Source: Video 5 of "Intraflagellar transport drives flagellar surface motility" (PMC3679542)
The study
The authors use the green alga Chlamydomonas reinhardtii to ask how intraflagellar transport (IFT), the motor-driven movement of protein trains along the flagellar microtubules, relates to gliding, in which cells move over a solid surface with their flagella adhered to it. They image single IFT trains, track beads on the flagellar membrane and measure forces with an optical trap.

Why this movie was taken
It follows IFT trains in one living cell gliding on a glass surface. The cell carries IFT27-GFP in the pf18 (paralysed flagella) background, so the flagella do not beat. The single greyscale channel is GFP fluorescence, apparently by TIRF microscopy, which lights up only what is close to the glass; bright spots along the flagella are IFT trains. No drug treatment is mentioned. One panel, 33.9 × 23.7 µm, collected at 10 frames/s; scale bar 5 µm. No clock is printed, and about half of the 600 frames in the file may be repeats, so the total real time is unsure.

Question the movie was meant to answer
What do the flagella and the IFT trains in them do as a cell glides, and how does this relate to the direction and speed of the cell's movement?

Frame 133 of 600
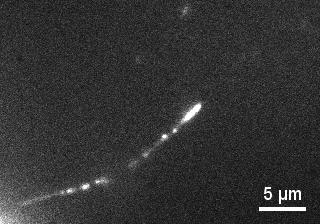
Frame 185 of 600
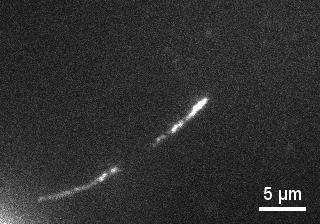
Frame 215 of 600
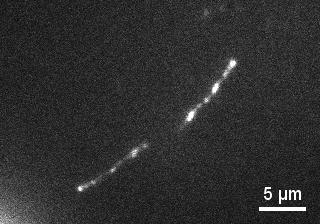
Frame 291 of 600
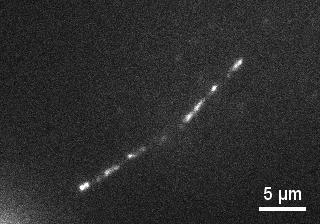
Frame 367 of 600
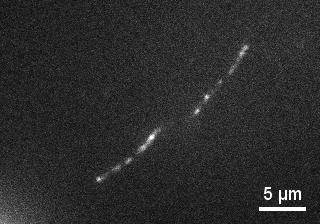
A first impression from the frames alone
The trailing flagellum moves base-first ahead of the cell and buckles, as if pushed rather than towed. Seen: at the reversal the trailing tip moves about 2.4 µm toward the cell while the leading tip advances 1–1.5 µm, and the trailing shaft is strongly bent by frame 206. From 342 to 359 the trailing tip has shifted roughly 1 µm while the leading tip has scarcely advanced; the trailing shaft is bent at 367 and straight by about 380. Inference: a flagellum simply towed by the leader should be under tension, with its tip moving no earlier than its base. Compression suggests force in the trailer directed toward the cell, for example tip-directed kinesin-2 acting on a surface-coupled train, or recoil of a stressed shaft and tilted cell body on release. The usual picture assigns propulsion to dynein in the leader, so a brief trailing-side push would be notable.

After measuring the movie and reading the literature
Rear flagellum slackens and bends as gliding starts
In one alga, at both gliding starts examined, the rear flagellum briefly moved forward faster than the front one, bent, and was straight again a second or two later, which may mean it went slack after letting go of the glass; what drives it was not tested.

What was not tested comes first: no motor was inhibited, and adhesion and height were not measured, so the cause stays open. The evidence is two gliding onsets in one cell.

A Chlamydomonas cell with both flagella on glass is a short chain. Dynein on glass-held trains pulls each flagellum toward its own tip, so a leader should tow a straight trailer. The first reader saw the trailer move ahead and bend.

In 2 of 2 onsets the trailing tip overtakes and the shaft bends; in 0 of 2 does it start first. At the reversal both tips start near frame 175. The trailer stops near 206, the leader near 218, after nearly equal travel. Tip-to-tip distance, immune to drift, falls from 22.26 to 20.67 um and returns to 22.1, with an S-bend at the minimum. At the second onset the leader creeps first; distance rises from 22.11 to 22.44, falls to 21.63 with a mild bow, and returns to 22.12. At rest it ranges only from 21.84 to 22.26 um, so the second event is small.

It is not general. In Video 2B an 8 um glide keeps the distance near 22.3-22.7 um almost throughout, and two published kymographs show no overtaking by eye.

Release of tension is the best account, at about even odds. Both events follow a standstill, and the second has a stretch before it shortens. Against it, no pre-stretch was measured at the first onset, shortening there grows for nearly 3 s into a tight S, the second goes below its resting length, and Video 2B starts from near-standstill without slack. Height change or body rotation could do part of the work.

A kinesin-2 push would need anterograde trains held on the glass in the trailer. A velocity scan that finds marked paused trains in Video 2B (46% near zero) gives 25% and 18% in the pushing trailer. That is above rest, 1% and 14%, but freely running trains carried forward with the flagellum would give 55% and 32%. So there is no sign of held trains, though bending blurs tracks and a few could be missed. The authors also never saw anterograde pausing before gliding, while body-leading motion does occur with dynein-1b inactivated.

The source paper plots this movie in Fig 4C. The trailing tip stops before the leader there, but the hand-drawn axis removes the bend and the text does not mention it. Searches found no description elsewhere. What remains is a modest mechanical detail, compatible with the published tug-of-war. Height-resolved imaging and fla10 cells at restrictive temperature would separate slack from push.

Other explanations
1) Kinesin-2 on glass-held anterograde trains pushes the trailer base-first, about 13%. For: overtaking and S-bend; body-leading motion in dhc1b-3 one-flagellum cells at restrictive temperature (23% of cells, 0.47 um/s, short range) and anterograde train forces near those of retrograde trains, 25-30 pN. Against: the test looked for trains fixed on the glass. Share within 0.5 um/s of the glass in the trailer is 25% (A) and 18% (B), below the 55% and 32% that free trains alone would give when carried by the measured tip speed (1.96 and 1.09 um/s). So the raised share over rest (1% and 14%) needs no glass-held trains. The same scan finds arrow-marked paused trains in Video 2B (46%). Caveat: bending blurs tracks, the scan under-detects during A, and a few dim held trains could be missed. No lasting lab-fixed track is evident by eye. The paper never saw an anterograde pause before gliding.
2) Height change or body rotation shortens the projected distance, about 25%. For: dim, blurred proximal trailer at 204; trailer axis turns from about 12 to 35 deg in A. Against: straightening a V alone would lengthen the distance, and the S is seen in the plane. Not testable in one focal layer; may act together with the main explanation.
3) Residual axonemal bending, about 10%. pf18 is paralysed; an abstract (PMC7005269, not opened) says such mutants do not beat in physiological conditions. Untested here.
4) Tracking artefact or drift, about 2%: tip distance cancels stage drift; A is far outside resting scatter, B modestly so.

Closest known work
Nearest, opened: PMC3679542 (source). Same cell and onsets; explains direction by balance of paused trains in two flagella, with detachment ending the balance; reports body-leading motion when dynein-1b is inactivated. Left as new: only the measured 1.6 and 0.8 um shortening and the bending of the trailer at two onsets in one cell.
PMC12021028 (opened, word search): gliding without either FMG1 isoform; the passages returned do not treat trailing-flagellum mechanics.
PMC11178357 (not opened, abstract): filamentous cyanobacteria buckle under their own gliding force; different organism and motor.
PMC7005269 (not opened, abstract): paralysed mutants do not beat in physiological conditions.
Searches 13, 23, 24, 25, 31, 35, 36 returned no report of this; they cover titles and abstracts of open papers only.

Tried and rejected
Repeated or spliced frames: none. First tracker failed on the trailing tip in A (glow) and clipped the leader in B. A check trailing tip and separation for A are invalid. A check separation after about frame 377 is invalid because the leading tip left its window; only 225-375 used. Train speeds in the tip frame were read by eye. Velocity scan plus free-train expectation: no excess of glass-fixed trains in the trailer. The expectation is a calculation from resting velocities, not a simulation of the images. Video 2A tried, leading tip unusable.

